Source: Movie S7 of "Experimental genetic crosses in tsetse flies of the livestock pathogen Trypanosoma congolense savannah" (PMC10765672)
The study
The authors infect tsetse flies (Glossina pallidipes) with pairs of trypanosome strains, one expressing red and one green fluorescent protein, then dissect the flies and examine the living parasites to test whether this species mates in the fly and which life cycle stages might be involved.

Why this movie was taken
It is part of the search for the forms present during a cross. It shows live epimastigotes (a stage with the kinetoplast, the mitochondrial DNA body, in front of or beside the nucleus) from a fly given strains Gam2 RFP and 1/148 GFP, 20 days after infection; they are presumably from the proboscis, though the caption does not say so. Single panel. The first frame looks like phase contrast; the last is darker with blue spots, presumably the DNA dye Hoechst 33342, which labels nuclei and kinetoplasts. Whether red or green fluorescence is also displayed is unsure. 58 frames; frame interval and scale are not given.

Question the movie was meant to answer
What are the shape and size of the trypanosome material in view, how is it arranged, how does it move, and where is its DNA?

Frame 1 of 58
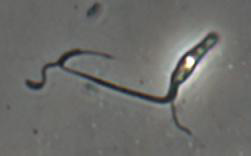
These are living *Trypanosoma congolense* from a tsetse fly infected with two strains. A trypanosome is a slender cell shaped by a microtubule corset beneath its membrane and driven by one flagellum, which runs along the body and usually beats from its tip toward its base, pulling the cell flagellum-first. In an epimastigote the kinetoplast, linked to the flagellar base, lies in front of or beside the nucleus. In the fly's mouthparts, epimastigotes attach by the flagellum, divide and give rise to infective metacyclics. Mating in *T. brucei* involves haploid gametes that entwine flagella and fuse; whether *T. congolense* has comparable stages is the study's question.

Here the material forms an extended, branched assembly. A swollen, blunt-ended body holding a very refractile inclusion and smaller vacuole-like spaces narrows into a thin shaft almost twice the body's length. The shaft forks at its far end into a tapering arm and a sinuous, club-tipped arm, and a fine filament, probably a free flagellum, projects near the bend by the swollen body. Great length alone is not abnormal: proboscis *T. congolense* include extremely long epimastigotes with rigid, drawn-out posteriors from about day 19 (PMC3384477). This could be one such cell, one that has not finished dividing, or several cells attached or entangled. The refractile inclusion is not evidence of DNA; phase contrast cannot locate nuclei or kinetoplasts, so cell number, ploidy and strain remain open, and one frame cannot show beating.

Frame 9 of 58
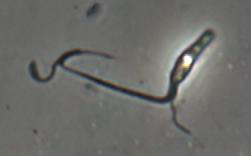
The trypanosome material is motile, but its effort goes into bending the two ends, not into swimming. The club-tipped arm curls progressively from a shallow hook into a deep U, with its tip swinging upward, while the swollen body flexes to one side around the narrowing beyond its inclusion and then straightens again. The shaft, the fork and the tapering arm hardly move, so the assembly makes no net progress.

Flagellar dynein sliding probably drives the arm's bending, and the stiff microtubule corset would turn it into deformation of the cell. The fine filament also changes curvature slightly, which fits a weakly beating free flagellum. The swollen body's sway could be active, or passive recoil from force transmitted along the cell. The ends follow different time courses, one cumulative and one back-and-forth, which fits more than one flagellum but does not prove separate cells. The still shaft may be stuck to the glass or simply rigid. The inclusion moves with the body, staying in place within it.

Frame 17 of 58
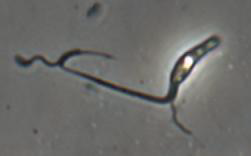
The club-tipped arm is undulating: its deep U opens as the bend shifts toward the fork, the tip swings up and then outward, and opposite bends follow behind, leaving the arm extended in a serpentine wave. The lift from U to raised tip is the quickest part, mostly within two frame steps. Bends that start near the tip and move toward the base match the usual trypanosome flagellar beat, so this arm probably carries a working flagellum with its distal end near the club. The earlier curling was therefore one phase of a beat, not a cumulative deformation as I described it.

The swollen body now swings as a whole for the first time. At frame 11 it flicks from its outward lean to almost upright and is back one frame later, turning at the neck; afterwards it only flexes gently just beyond the inclusion. So brief a stroke and return needs a fast drive or a fast recoil. It coincides with the arm's quick lift, but the shaft between the two ends stays still, so force passed along from the arm is a less likely cause. Two motors are plausible, but cell number remains open. The fine filament barely moves, weakening the case that it is beating. The assembly still makes no headway, probably because the shaft is held or too rigid.

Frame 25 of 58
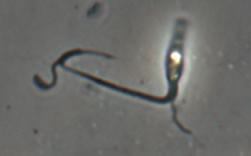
The swollen body swings again from its narrow neck, near the bend into the shaft, this time over several frames. It straightens and moves from leaning away from the shaft to nearly upright, with a partial reversal on the way, while the whole view drifts out of focus and back. At the end the shaft is sharp again but the blunt tip is still blurred, so the tip has either tilted out of the focal plane or swept through the exposure; in both cases it is free of the glass. The reversals over a still shaft fit a flagellum working in or near this body, though none is resolved there.

The fine filament shows its clearest movement so far: in frame 24 its far end hooks sharply back, and one frame later it lies straight again. Its base is not displaced, so this looks like bending within the filament, which fits a weakly and intermittently active free flagellum better than a passive thread, though drag from a passing flow is possible.

The club-tipped arm folds from its serpentine wave back into a hook, with a sharp bend next to the fork. The return of this shape supports a repeating flagellar beat. The shaft and tapering arm hold still, so both ends bend against a common anchored or rigid middle. Cell number and DNA position remain unresolved.

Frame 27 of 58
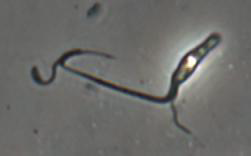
The swollen body flicks back outward, away from the shaft, reversing its earlier swing. Most of this turn happens in a single frame step and then slows sharply. The body keeps its outline and pivots where it joins the narrow neck, so bending is concentrated at this flexible junction, while the microtubule corset probably keeps the wider part stiff. The blunt tip is sharp again, so its blur came from tilt or motion and not from a change in structure. The vacuole-like spaces between the inclusion and the tip are clear again, in the same order.

A flagellar stroke could drive so quick a turn, but elastic recoil of a bent neck would also start fast and slow down. The club-tipped arm only lifts its tip, reshaping its hook into a U, so it is unlikely to power the flick. The shaft, fork and tapering arm stay put, and the fine filament shifts only slightly.

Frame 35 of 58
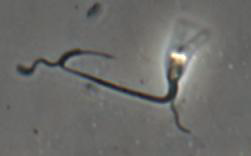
The swollen body moves in bursts: after a slight extra outward lean it creeps partway back and almost rests for several frames, then whips toward upright within a single exposure. The fast turn smears its tip into a fan and its inclusion into a shorter band, because the neck acts as the pivot. Recoil would have to be held back during such a rest, perhaps by brief sticking to the glass, so an intermittent flagellar stroke now seems likelier.

The club-tipped arm repeats its earlier sequence: the hook opens, the tip rises and swings outward, and the arm ends in tight, opposite bends that again move toward the fork. The tip reaches its raised position 18 frames after it first did, with the same quick lift just before. This strengthens the case for a cyclic flagellar beat. Much of it happens while the body barely moves, so the two ends seem independently driven, though cell number is still open. The shaft, fork and tapering arm stay still, and the fine filament only curls slightly at its end.

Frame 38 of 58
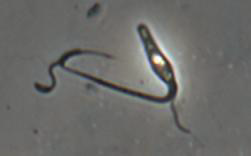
The swollen body completes its whip by passing upright and leaning in over the shaft. Most of the turn is over within one frame step. The tip is still slightly smeared there, then the body almost stops, and its inclusion and vacuole-like spaces regain their shapes and order, so the fast stroke bent the neck without rearranging the contents. The body has now paused leaning both outward and inward, so recoil to one resting shape cannot explain the whole movement. Intermittent flagellar bending near the neck is likelier, although no flagellum is resolved there.

The club-tipped arm folds down beside the fork, its outer bends opening as a sharp turn forms at its base. This repeats the fold that ended its previous wave and fits a beat travelling from tip to base. Arm and body slow together here, so some mechanical coupling remains possible despite their earlier independence. The fine filament only smooths slightly, and the shaft, fork and tapering arm stay fixed.

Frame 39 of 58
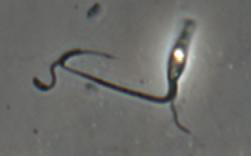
The swollen body reverses its inward stroke, flicking through upright to lean slightly outward, away from the shaft, in one frame step. The neck straightens as the body turns, while the shaft beyond the bend holds still, so the neck is again the hinge. The blunt tip is smeared across its path and the inclusion, nearer the hinge, stays compact, as expected of a stiff body caught mid-swing.

Fast turns now occur in both directions, which fits alternating flagellar bending near the neck. At this size viscosity damps inertia almost at once, so momentum cannot carry the body past upright. Elastic recoil could still power this outward half if the relaxed neck leans outward, but something must then bend it inward.

The club-tipped arm only raises its tip a little, which weakens the mechanical coupling I left open. The fork, tapering arm and fine filament stay almost unchanged, and cell number remains unresolved.

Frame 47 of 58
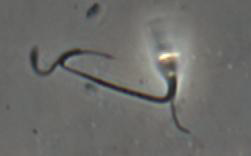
The swollen body goes through nearly two more bending cycles, and the strokes now come closer together. It finishes its outward swing, settles there for a few frames, then whips inward so fast that one exposure catches it in two positions, making its single inclusion look double. It swings out again through upright but stops short of its former lean before the next inward whip smears the tip into a fan and the inclusion into a band.

Outward turns slow into a lean while inward whips start abruptly, so active bending near the neck probably drives the inward stroke, with elastic recoil contributing to the return. The uneven timing and reach suggest irregular flagellar bursts; no flagellum is resolved there.

The club-tipped arm opens its hook for a third time, slowly lifting its tip into a U. Its slower rhythm across two body strokes supports independent drives, though not separate cells. The shaft, fork, tapering arm and filament remain almost still.

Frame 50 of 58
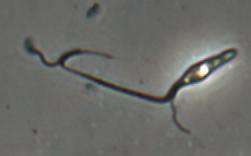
The swollen body finishes its inward whip, leaning over the shaft, then flings straight back through upright to a strong outward lean. This return spans only two frame steps and smears tip and inclusion midway, so my contrast between active inward strokes and slower elastic returns looks too strong. As the body swings out, the neck curves outward next to it while still upright near the shaft, then the whole neck inclines. A flagellum bending the neck in both directions would explain this, though recoil toward an outward-curved resting shape could still contribute.

The fine filament gains a small ripple near its base during the outward stroke, while its tip stays put. It may be the free end of the flagellum driving the neck, or its base may simply be tugged.

The club-tipped arm opens its U and swings the tip outward into a shallow S, continuing its slower, repeating beat. The shaft, fork and tapering arm remain fixed.

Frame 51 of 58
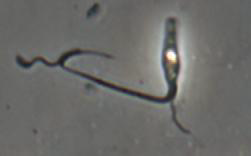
The swollen body whips back inward from its strong outward lean to upright in one frame step, with little sign of the rest that followed earlier outward swings. The neck loses its outward curve and rises steeply from a tight bend at the shaft, while the body keeps its outline and the order of its contents. Its blunt tip is faintly smeared, so the body was still turning during this exposure. So prompt a reversal fits a flagellum bending the neck both ways, though none is resolved there.

The ripple at the base of the fine filament persists although the body has swung right back, and its tip stays put. A simple tug from the leaning body should have relaxed with the lean, so weak bending of the filament's own, as in a poorly active free flagellum, gains some ground. The ripple is small and is not seen travelling outward, so this stays tentative.

The club-tipped arm sweeps its tip outward and down, tightening its shallow S into opposite bends in one step. The still shaft and fork argue against either end driving the other.

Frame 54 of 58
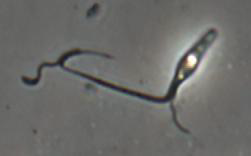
The swollen body turns outward again from upright and ends leaning well away from the shaft; its preceding inward stroke stopped near upright, short of the earlier inward leans. The outward swing starts gently, speeds up and then slows, with less smearing than the previous fling, so stroke length and speed both vary.

The neck first curves outward beside the body while still upright near the shaft, then inclines as a whole. This repeated order suggests a bend travelling from body to shaft, which fits flagellar bending but could also be passive unbending. A granule near the neck brightens, as it did in earlier outward swings, probably because the body rolls or shifts in focus as it turns.

The club-tipped arm folds its tip downward as its bends shift toward the fork, consistent with another tip-to-base beat. The fine filament's basal ripple straightens in one frame and then returns while the body swings one way throughout, again out of step with the body. The shaft, fork and tapering arm hold still. DNA position remains unresolved.

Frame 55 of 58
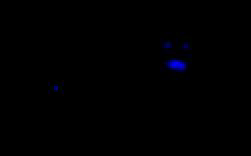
The movie now shows DNA-dye fluorescence, presumably Hoechst, instead of cell outlines. Most of the assembly's DNA lies in the swollen body, if the view has not shifted. A bright crosswise band is probably a nucleus, perhaps with a neighbouring spot, stretched by the body's swing during the exposure. Two faint patches lie beyond it on the blunt-tip side, one to each side of the body's midline. They are dimmer and at least as broad as the compact spot elsewhere in the view, so two kinetoplasts are a poor fit. One DNA mass farther from the hinge, caught at both ends of a stroke, explains them better, because a body turning at its neck lingers at the ends and crosses the middle fast.

One small, compact spot lies below the fork, close to where the club swings when the arm folds down, perhaps a kinetoplast or DNA fragment there. No nucleus-sized signal accompanies it, and none is detectable along the shaft, which weakens the case for several complete cells. Without outlines, the DNA cannot be placed precisely or cell polarity judged. No RFP or GFP image is shown, so strain remains unknown.

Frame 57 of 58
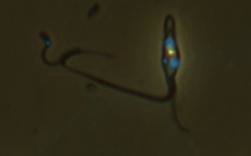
The swollen body holds two nucleus-sized DNA masses, one on each side of its refractile inclusion. A smaller spot, probably a kinetoplast, lies beside the mass nearer the neck, an epimastigote-like arrangement. Another small spot lies in the club; it moved from below the fork to this raised position between the two dye-only images, so it travels with the arm. The tip-side patches were probably one nucleus smeared by a swing: the second dye image shows only one patch there, and the combined image one mass. The bright band combined the neck-side nucleus and its neighbouring spot. Because of this smearing, the two nuclei's DNA contents cannot be compared.

Two nuclei and two probable kinetoplasts fit incomplete, unequal division, with the club-tipped arm receiving a kinetoplast and flagellum but no detectable nucleus. In the *T. congolense* proboscis, very long epimastigotes have been found apparently dividing off very short daughters (PMC3384477). Attached cells or fusion remain possible. A kinetoplast in the club would put the flagellar base there, so I may have had the arm's polarity reversed: bends moving toward the fork would run base to tip. The shaft and tapering arm show no DNA signal.

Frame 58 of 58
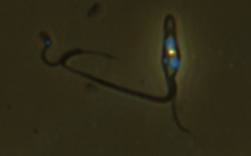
The assembly does not visibly change. Arm, body, shaft and filament all match the previous image, and since arm and body had both been moving through almost every earlier step, this is probably the same combined image held on screen. It cannot show that the flagella stopped beating, and it adds no independent view of the DNA. The swollen body keeps its two nucleus-sized masses on either side of the refractile inclusion, with the small probable kinetoplast beside the neck-side mass. The other small spot stays at the base of the club, and no DNA signal appears in the shaft or tapering arm.

The club spot is unlikely to be noise because the two dye-only images also show it, following the arm. The arrangement fits a cell whose nucleus divided but whose division went wrong, leaving both nuclei in one body and one kinetoplast far away along the shaft. Fusion or attachment of two cells could give the same count. Without a reporter image, a measure of DNA content or a resolved membrane between the nuclei, the movie cannot identify this as a mating product.

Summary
The material is a branched trypanosome assembly that bends vigorously at two ends around a still middle and makes no headway. A swollen, blunt-ended body, a narrow neck, a long shaft and a fork into two arms kept the same layout throughout. The club-tipped arm sent bends toward the fork in a regular hook-to-serpentine cycle, raising its tip at frames 11, 29 and 48, as expected of a working flagellum with a period of about 18 frames. The body was irregular: it flexed gently, flicked to upright and back at frame 11, and from about frame 19 swung repeatedly from its neck, at most by about 70° in two frames. Fast strokes in both directions (frames 11, 25–26, 35–39, 43–51), with uneven pauses, favour active bending at the neck, although no flagellum was resolved there and elastic recoil may contribute. The fine filament hooked its far end in frame 24 and rippled weakly at its base out of step with the body, so it is probably a poorly active free flagellum. The shaft and tapering arm hardly moved, probably because they were held or rigid. In frames 55–58 DNA dye revealed two nucleus-sized masses and one small spot in the body, plus another small spot in the club. Incomplete, unequal division explains this most simply; attachment or fusion remains possible. Real durations are unknown.

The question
The movie answers this partly. Shape and arrangement are clear from frame 1: swollen body, narrow neck, long shaft, fork, one tapering and one club-tipped arm, and a fine filament near the neck. No scale is given, so only relative size can be stated: the shaft is almost twice as long as the swollen body, and the club-tipped arm about four-fifths of it. Movement is clear in frames 1–54: the club arm undulates, the body swings at its neck, and nothing swims. DNA is clearest in frame 57 (frame 58 looks like the same image): two probable nuclei flank the refractile inclusion, one probable kinetoplast lies beside the neck-side nucleus, and another lies in the club; the shaft and tapering arm show none. Polarity is not settled. In the same study's Movie S2 a trypanosome has a refractile inclusion toward its blunt end, an undulating anterior at the other and a projecting flagellum; by analogy this blunt tip would be posterior. The stiff shaft also resembles the rigid elongated posterior of proboscis epimastigotes (PMC3384477). Cell number, strain and ploidy are unresolved, so the movie does not show mating.

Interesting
1. The club carries a probable kinetoplast and a beating arm but no detectable nucleus. In the proboscis of the related *T. simiae*, 19 of 1463 cells were such anucleate "zoids" (PMC10337175), and *T. congolense* epimastigotes can apparently divide off very short daughters (PMC3384477). The club could be a similar product still attached. Moderately sure; test with membrane, basal-body and flagellar markers, and by following it to separation.

2. Bends in the club arm travel toward the fork in all three cycles. With the kinetoplast in the club, this would be a base-to-tip beat. Normal *T. brucei* uses that beat only intermittently, when it tumbles and reorients (PMC9536576), so its persistence here would be the unusual part. The direction is sure, but the polarity is tentative; test with high-speed imaging and basal-body labelling.

3. Two nuclei share one body with no visible boundary. They could be sisters from mitosis or come from two parents. Sisters seem likelier, with low to moderate confidence; test with parental RFP and GFP reporters, DNA content per nucleus and strain-specific genotyping. The refractile inclusion between them, of unknown nature, could be tested with lipid and acidocalcisome dyes.

